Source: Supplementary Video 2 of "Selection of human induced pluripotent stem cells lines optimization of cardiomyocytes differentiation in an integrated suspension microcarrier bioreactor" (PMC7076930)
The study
The authors look for a human induced pluripotent stem cell line that can be expanded and turned into heart muscle cells on microcarriers in one continuously stirred tank bioreactor. The 22-day process has four phases: expansion, differentiation, purification in lactate medium without glucose, and recovery.

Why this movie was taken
It is one of a series filmed at different days of the process. It shows line FR202 (made from lung fibroblasts) on Geltrex-coated Cytodex 1 microcarriers, on which the cells form cell/microcarrier aggregates. The sample is from day 14, the end of differentiation: 5 days of expansion, then 9 days of differentiation started with the GSK3β inhibitor CHIR99021 for 24 h, followed by the Wnt inhibitor IWR-1. Purification has not started. Single greyscale transmitted-light view (exact mode not stated), no fluorescent marker. No clock or scale bar; frame interval and magnification are not given.

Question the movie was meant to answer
At the end of differentiation, do the aggregates show any activity of their own, and if so, which ones, where and with what timing?

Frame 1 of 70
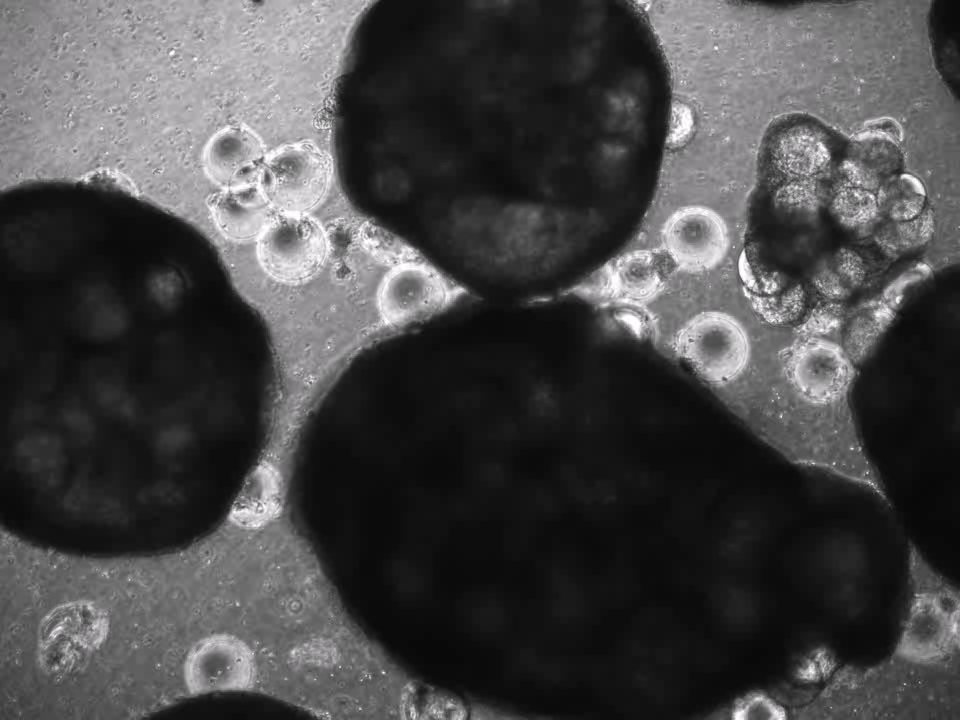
Human iPSCs have grown over and between Cytodex 1 beads, binding them into compact tissues that should now contain cardiomyocytes. In other hiPSC work, a CHIR99021 pulse activates Wnt signalling and drives cells to mesoderm, then blocking Wnt with IWR-1 steers them toward the cardiac lineage. Young cardiomyocytes of this kind depolarise spontaneously; calcium entry and release trigger sarcomere shortening, and gap junctions spread the impulse so that a connected tissue can beat as one. The movie tests whether these aggregates do so, and whether neighbours share a rhythm. Because lactate selection has not begun, non-cardiac cells probably remain, and they could be pulled passively by contracting neighbours.

The largest tissues, about five to nine bead diameters across, are so thick that they block most of the light, with beads or thinner regions showing only as faint pale patches. The lobe at one end of the longest aggregate suggests that smaller aggregates fused. A smaller cluster still shows its individual beads, while nearby beads lie almost bare, so colonisation was uneven. Several large aggregates touch or nearly touch, but contact does not establish electrical coupling. Smooth, continuous margins suggest cohesive tissue; one still frame cannot reveal whether any of it contracts.

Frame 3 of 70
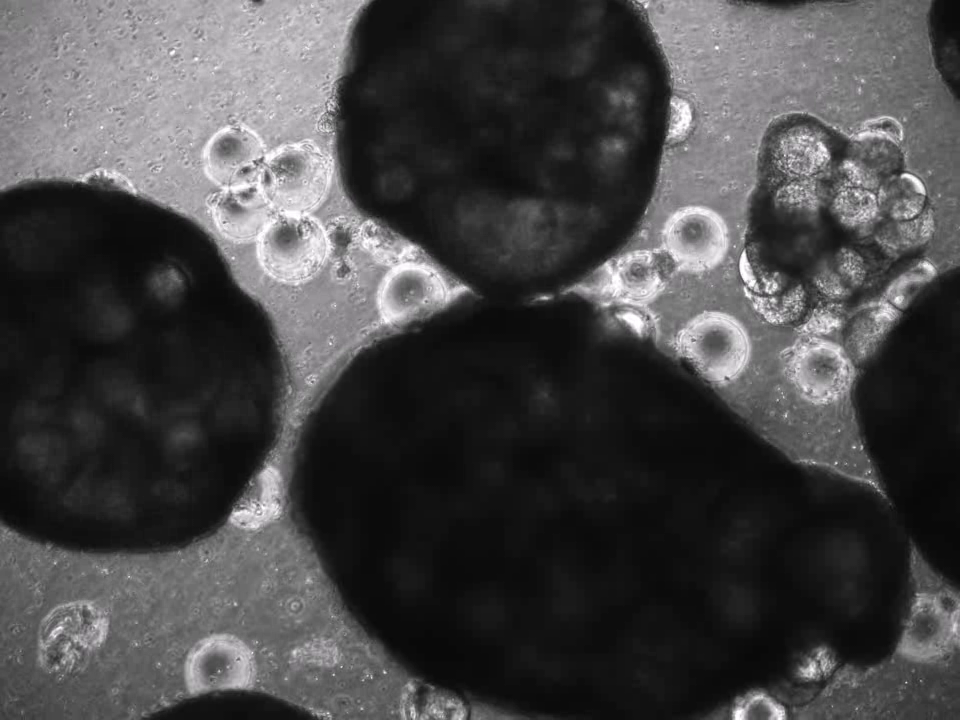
Several aggregates change shape on their own within three frames, the first sign of activity. In the one beside the long, lobed aggregate, the flank facing that neighbour moves outward by about a tenth of a bead diameter between the first two frames, then hardly more. Pale patches inside the flank shift the same way, and the lower margin rises by nearly as much. The tissue is therefore changing shape rather than drifting, and loose beads stay put, which argues against flow or stage movement.

The upper aggregate, which touches the long one's side, moves over the same step: its inner patches and attached bead shift away from that contact by up to a tenth of a bead diameter. At frame 3 the aggregate touching the lobe pulls its outer edge in slightly. Sarcomere shortening in cardiomyocytes is the likely source, but one step each cannot tell contraction from recoil. Return and repetition would establish beating. The long aggregate shows no clear deformation, so there is no evidence that movement spreads to it from its neighbours.

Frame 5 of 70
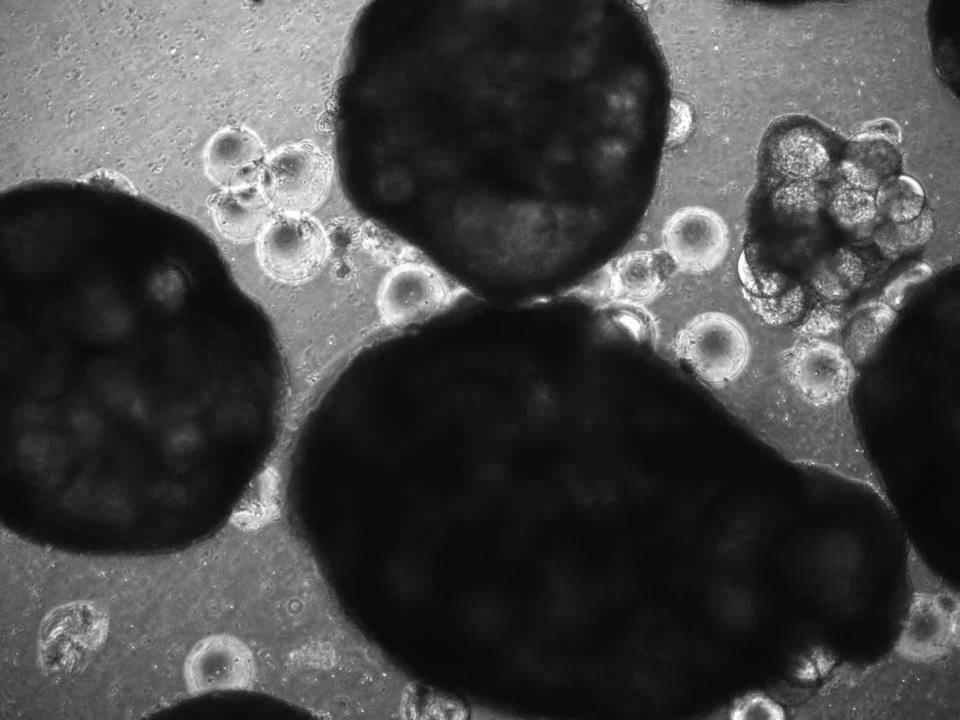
The small bead-filled cluster now twitches, and the pattern looks like its own contraction. At frame 4 its top and outer beads are drawn toward its dark, cell-rich waist by about a twentieth of a bead diameter, and a bead at its lower end is displaced too; by frame 5 most of this has reversed. The waist itself moves little, so the cluster deforms rather than shifting as a block. The aggregate touching the lobe moves out again over the same frames, returning from its brief retraction, so some pull on the cluster is possible, but the beads lying between the two barely move. Cardiomyocytes in the thick waist are the probable source.

The long aggregate, quiet before, begins to move at its lobe end, where the lobe draws in slightly and the opposite flank pushes out by about a fifteenth of a bead diameter. The aggregate that moved first is only settling slowly, its lower margin sinking part of the way back. The tissues are not moving in unison, and with no repeated cycle yet, rhythmic beating remains unproven.

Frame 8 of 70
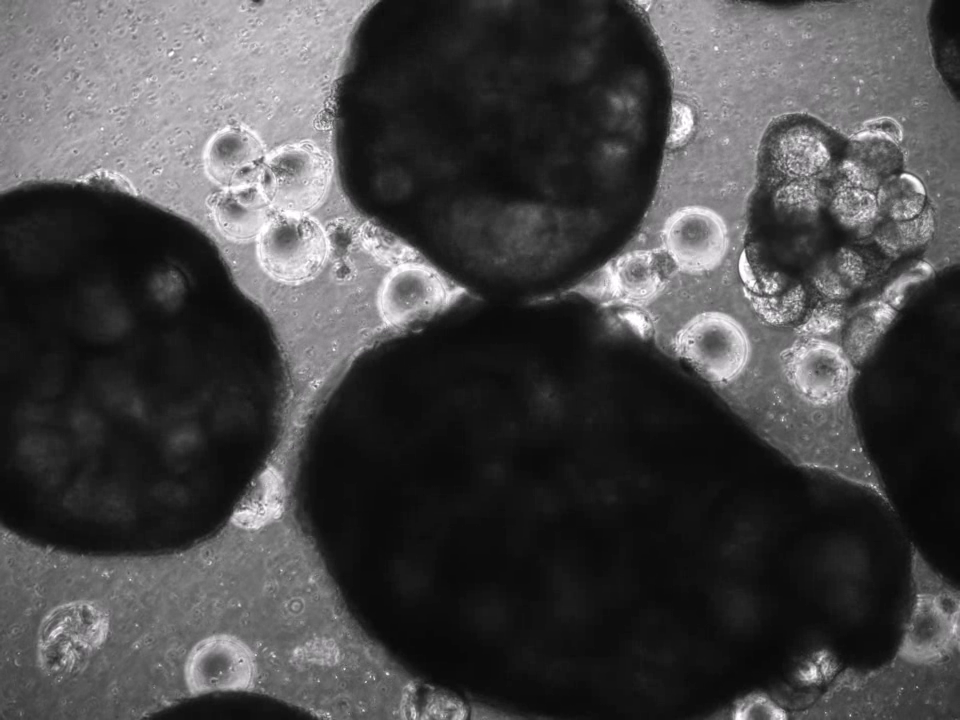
The long aggregate completes its first clear excursion, and its two ends act one after the other. At frame 6 the lobe is pulled in by about a tenth of a bead diameter and the tissue next to it follows, while the middle stays nearly still and the opposite flank is pushed outward. At frame 7 the lobe springs out by about a sixth of a bead diameter as the flank draws in by about a seventh and the interior shifts toward the lobe. Frame 8 holds that shape, and the shoulder next to the upper aggregate bulges while the length is reduced.

Cardiomyocytes shortening at the lobe end first and at the flank end about one frame later would explain this, as a contraction spreading along the tissue would do; elastic recoil of the lobe probably adds to it. The margin of the aggregate touching the lobe follows the lobe very slightly, so the two are probably linked mechanically. The bead-filled cluster has returned to rest and the first-moving aggregate stays almost still, so the long aggregate has its own contractile source. A single cycle does not establish rhythm.

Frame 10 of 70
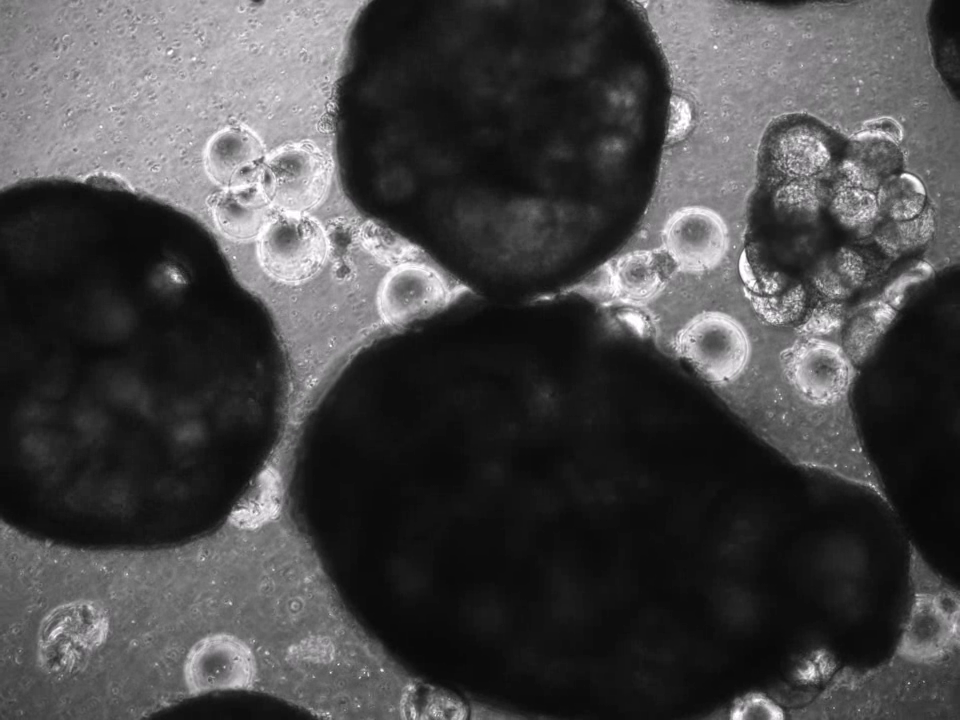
The first aggregate to deform repeats its movement, the strongest evidence so far that this tissue beats. Its flank facing the long aggregate draws in by about a seventh of a bead diameter at frame 9. By frame 10 it is back out, the upper inner patch has flared and the lower margin has lifted by about an eighth. The opening frames ran in the same order, eight frames earlier. Cardiomyocytes near the flank may shorten first and others later, or the flank may simply rebound.

The upper aggregate also repeats. At frame 9 its inner patches and attached bead jump away from the contact with the long aggregate by up to a seventh of a bead diameter, then slide part of the way back by frame 10, as they did seven frames before. It is therefore a second likely beater.

The long aggregate relaxes meanwhile: its flank, held in at frames 7 and 8, moves out by about a tenth of a bead diameter at frame 9, as its neighbour's flank draws in. The lobe settles back. Loose beads and the bead-filled cluster stay put. More cycles are needed to judge regularity.

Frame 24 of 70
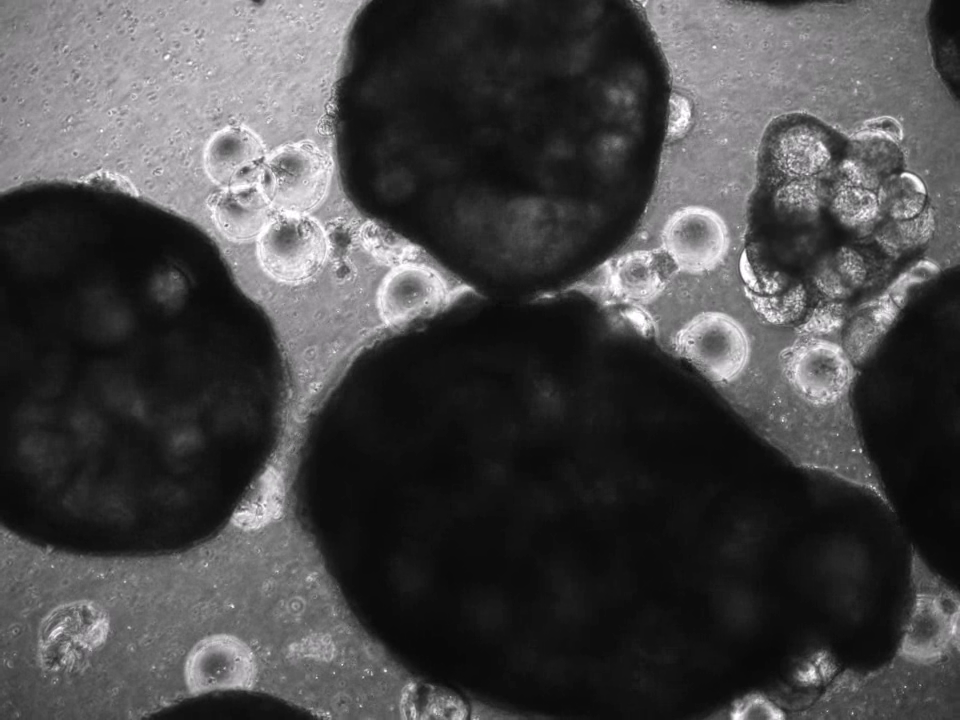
Activity now repeats in at least four aggregates, which strengthens the case for spontaneous cardiomyocyte beating. In the first-moving aggregate the upper inner patch is bright at frames 10 and 11, dim at 15 to 17 and bright again at 18 and 19, and the lower margin lifts and drops with it. The patch probably brightens because deforming tissue tilts or thins around an embedded bead. The flank draws in at 17, again just before the flare.

The upper aggregate jumps away from its contact with the long one at 16 and 23; with 2 and 9 before, that is an even seven-frame rhythm. The long aggregate keeps its lobe-then-flank order, with the lobe in at 12 to 13 and 22 to 23 and the flank in at 14 and 24, but its intervals are uneven, seven and then ten frames. The aggregate touching the lobe pulls its edge in at 12 and, more fully, at 20.

Two touching tissues with different intervals are not paced as one. The bead-filled cluster stays nearly quiet, loose beads hold position and no tissue shows lasting remodelling.

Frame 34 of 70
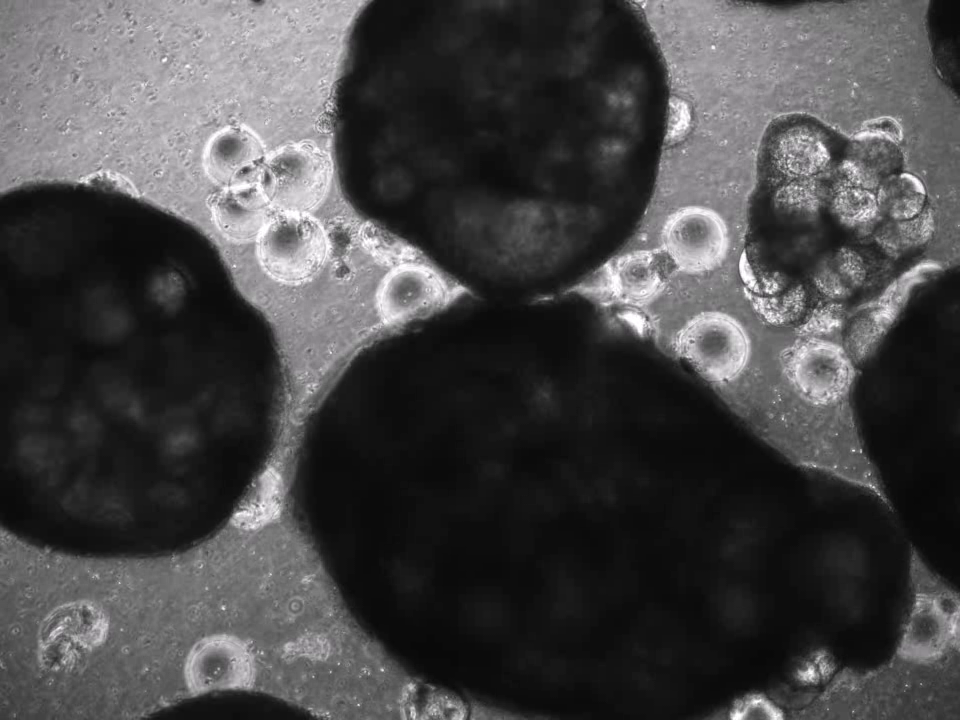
The bead-filled cluster twitches a second time, so a tissue of only about a dozen visible beads probably contracts too. At frame 28 its top and outer beads are drawn toward the dark waist exactly as they were at frame 4, and are almost back by 29. The aggregate touching the lobe retracts its edge at 28 as well, by about a sixth of a bead diameter. Its retractions at 12 and 20 left the cluster nearly still, however, and the beads between them barely move, so passive pulling is unlikely. The cluster's slow rhythm, 24 frames between twitches, fits a small group of cardiomyocytes with its own pacemaking.

The first-moving aggregate beats on, its flank in at 26, its patch bright and lower margin lifted at 27 and 28, and settled by 29, so its beats come about every eight to nine frames. The upper aggregate jumps again at 30 to 31, keeping its seven-frame interval. In the long aggregate the lobe is in at 32, with the flank pushed out, and the flank is in at 33, nine frames after 24. These look like separately paced, reversible contractions; each tissue keeps its overall form.

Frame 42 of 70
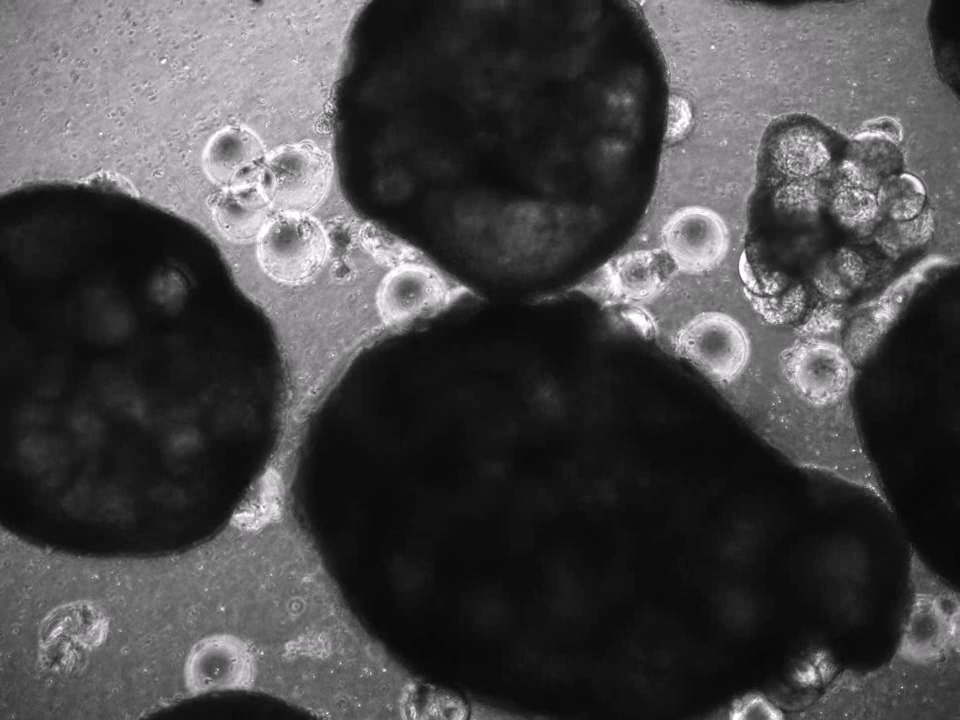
The first-moving aggregate completes another beat in its usual order. Its flank draws in by about a tenth of a bead diameter at frame 35; at 36 and 37 it is back out with the upper inner patch bright and the lower margin lifted, and by 38 the patch is dim. The pull comes nine frames after the one at 26, as expected of steady pacemaking. The flank may shorten first and then rebound, or other cardiomyocytes may shorten later.

The other large tissues beat at their own times. The aggregate touching the lobe retracts its edge at 36, the upper aggregate jumps away from its contact at about 38, and the long aggregate pulls its lobe in at 40 to 41 before its flank draws in at 42, nine frames after 33. The bead-filled cluster stays at rest.

A rounded, translucent body also begins to edge out beside the aggregate touching the lobe, advancing about a tenth of a bead diameter after frame 36. It does not return with the beat, unlike the dark tissue margin. It is probably a loose bead shifting, though a fluid-filled bleb is possible.

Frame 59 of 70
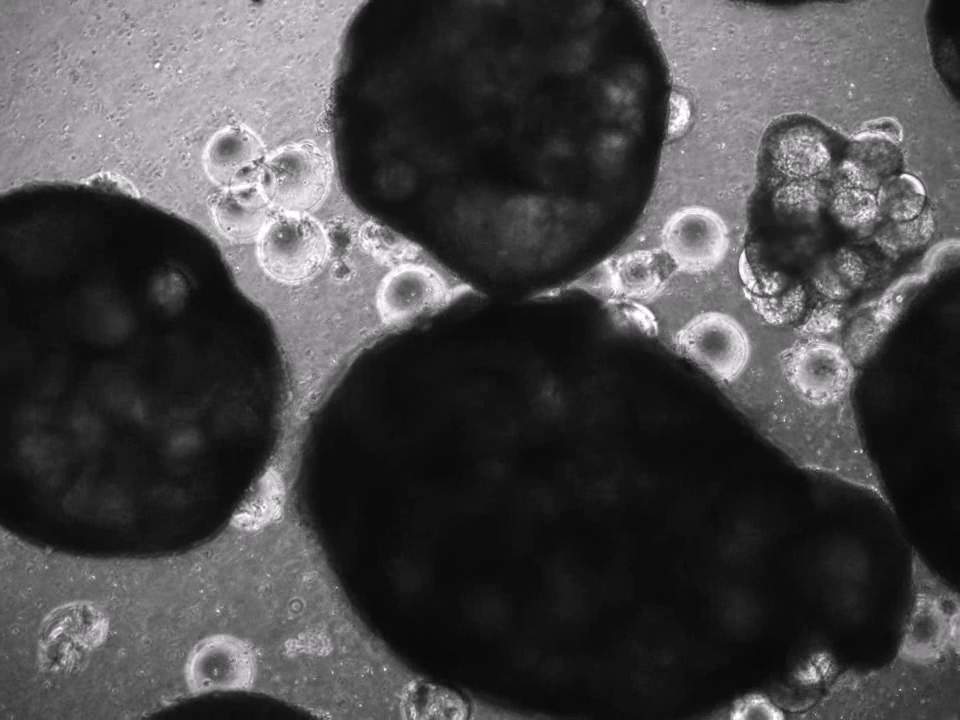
All the beaters keep going, and the long aggregate shows its cycle most clearly. Its flank is in at 51, recovers within about two frames, stays nearly still until 56, bulges slightly at 57 to 58 as the lobe pulls in, then snaps in by about an eighth of a bead diameter at 59. The last outward bulge is therefore probably the lobe end's contraction pushing the flank, not slow relaxation. Its flank beats at 42, 51 and 59, eight to nine frames apart.

The first aggregate pulls its flank in at 44 and 53, nine frames apart, with the flare and raised margin one to two frames later. The aggregate touching the lobe retracts at 45 and 54. The upper aggregate jumps at 44, 51 and 58, seven frames apart, so its timing slides past that of the long aggregate it touches: two frames after it at 44, together at 51, one frame before it at 58. That argues against one-to-one coupling.

The bead-filled cluster twitches again at 50 to 51, about 23 frames after 28 and between two retractions of its neighbour, which supports its own pacemaking. The translucent body moves out by a further fifth of a bead diameter, fastest before 50.

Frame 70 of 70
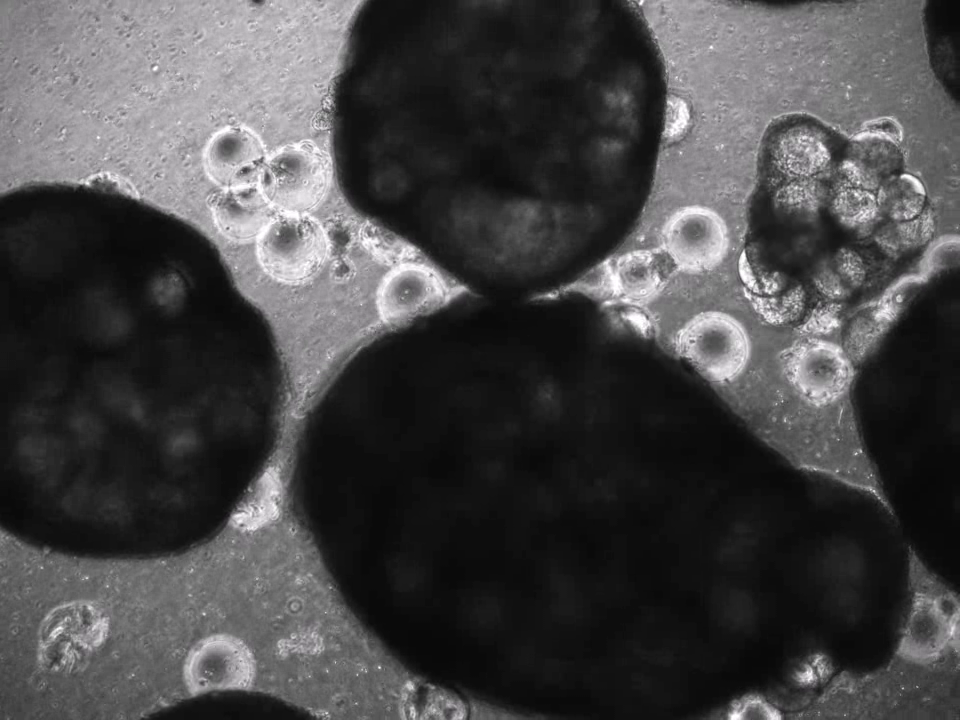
The aggregates end the movie still beating on separate clocks, so day-14 tissue probably contains working cardiomyocytes before any lactate purification. The first aggregate pulls its flank in at frame 62, flares with its lower margin lifted at 63 and 64, and has settled by 65, again nine frames after its last beat. The aggregate touching the lobe retracts at 64.

The long aggregate recovers from its inward phase at 59 within about two frames. Its lobe then pulls in at 65 to 66, pushing the flank out, and the flank is in at 67, eight frames after 59, and nearly recovered by 70. The upper aggregate jumps at 65, seven frames after 58. From their first clear beats to these, the upper aggregate has averaged 7.0 frames per beat and the long one about 8.6, although they touch. Contact has therefore not given them a common pacemaker, though weaker mechanical or electrical influence remains possible.

The bead-filled cluster stays quiet after its last twitch, and free beads barely move. The translucent body edges out only slightly more. Without a clock, beats per minute stay unknown.

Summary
By day 14, cells bound to Cytodex 1 beads form compact tissues that contract repeatedly, probably through spontaneously depolarising cardiomyocytes. The four large aggregates well inside the view all beat. The first-moving one pulls its flank in at frames 1, 9, 17, 26, 35, 44, 53 and 62, and one to two frames later its inner patch flares and its lower margin lifts. The long one pulls in its lobe and then, about a frame later, its opposite flank, at 7, 14, 24, 33, 42, 51, 59 and 67. The one touching the lobe retracts its edge at 3, 12, 20, 28, 36, 45, 54 and 64. The upper one jumps away from its contact with the long one at about 2, 9, 16, 23, 30, 38, 44, 51, 58 and 65.

Two aggregates cut off by the edge of the view also move about every seven frames. The small bead-filled cluster twitches only at 4, 28 and 50–51. The large tissues keep their form and free beads barely move, but a translucent body slowly emerges beside the aggregate touching the lobe.

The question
Yes: at the end of differentiation nearly every tissue in view is active, large or small, and free beads that stay put argue against flow or stage motion. The rhythms fall into three groups. The first-moving, long and lobe-touching aggregates average 8.6 to 8.7 frames per beat, the upper and the two cut-off ones about 7.0 to 7.3, and the cluster about 23.

The beats are not shared. The upper and long aggregates touch, yet the upper makes nine intervals in the time the long one makes a little over seven. The long aggregate's flank beat follows its lobe-side neighbour's by a lag that wanders between two and six frames. Absolute rates are unavailable without a clock, sampling limits each beat time to about a frame, and motion alone cannot give cardiomyocyte purity.

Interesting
Touching tissues keep different rates. In other work, cardiomyocytes in direct contact synchronise within dozens of minutes, and compressed pairs of cardiac spheroids do so at once (PMC8313529). These aggregates came from a stirred tank, so perhaps they met only after sampling, before gap junctions formed, or non-cardiac cells separate their muscle. High confidence in the different rates, low in the cause; test by calcium imaging of one touching pair for hours.

The long aggregate shortens at the lobe end first. A pacemaker near the lobe with a contraction spreading away would explain it, and the lobe may be a fused smaller aggregate. The first-moving aggregate also contracts in sequence. Moderate confidence; test with faster calcium imaging.

The bead-filled cluster draws its beads toward its dark waist at all three twitches, twice while its neighbour was not retracting. A few cardiomyocytes probably suffice to move it. Moderate confidence; test with cardiac troponin staining.

The translucent body advances about a third of a bead diameter from frame 36, steadily rather than beat by beat, so drift of a loose bead or swelling of a fluid-filled bleb fits better than being pumped out by beating. High confidence in the movement, low in its identity; test with membrane dye and focal stacks.

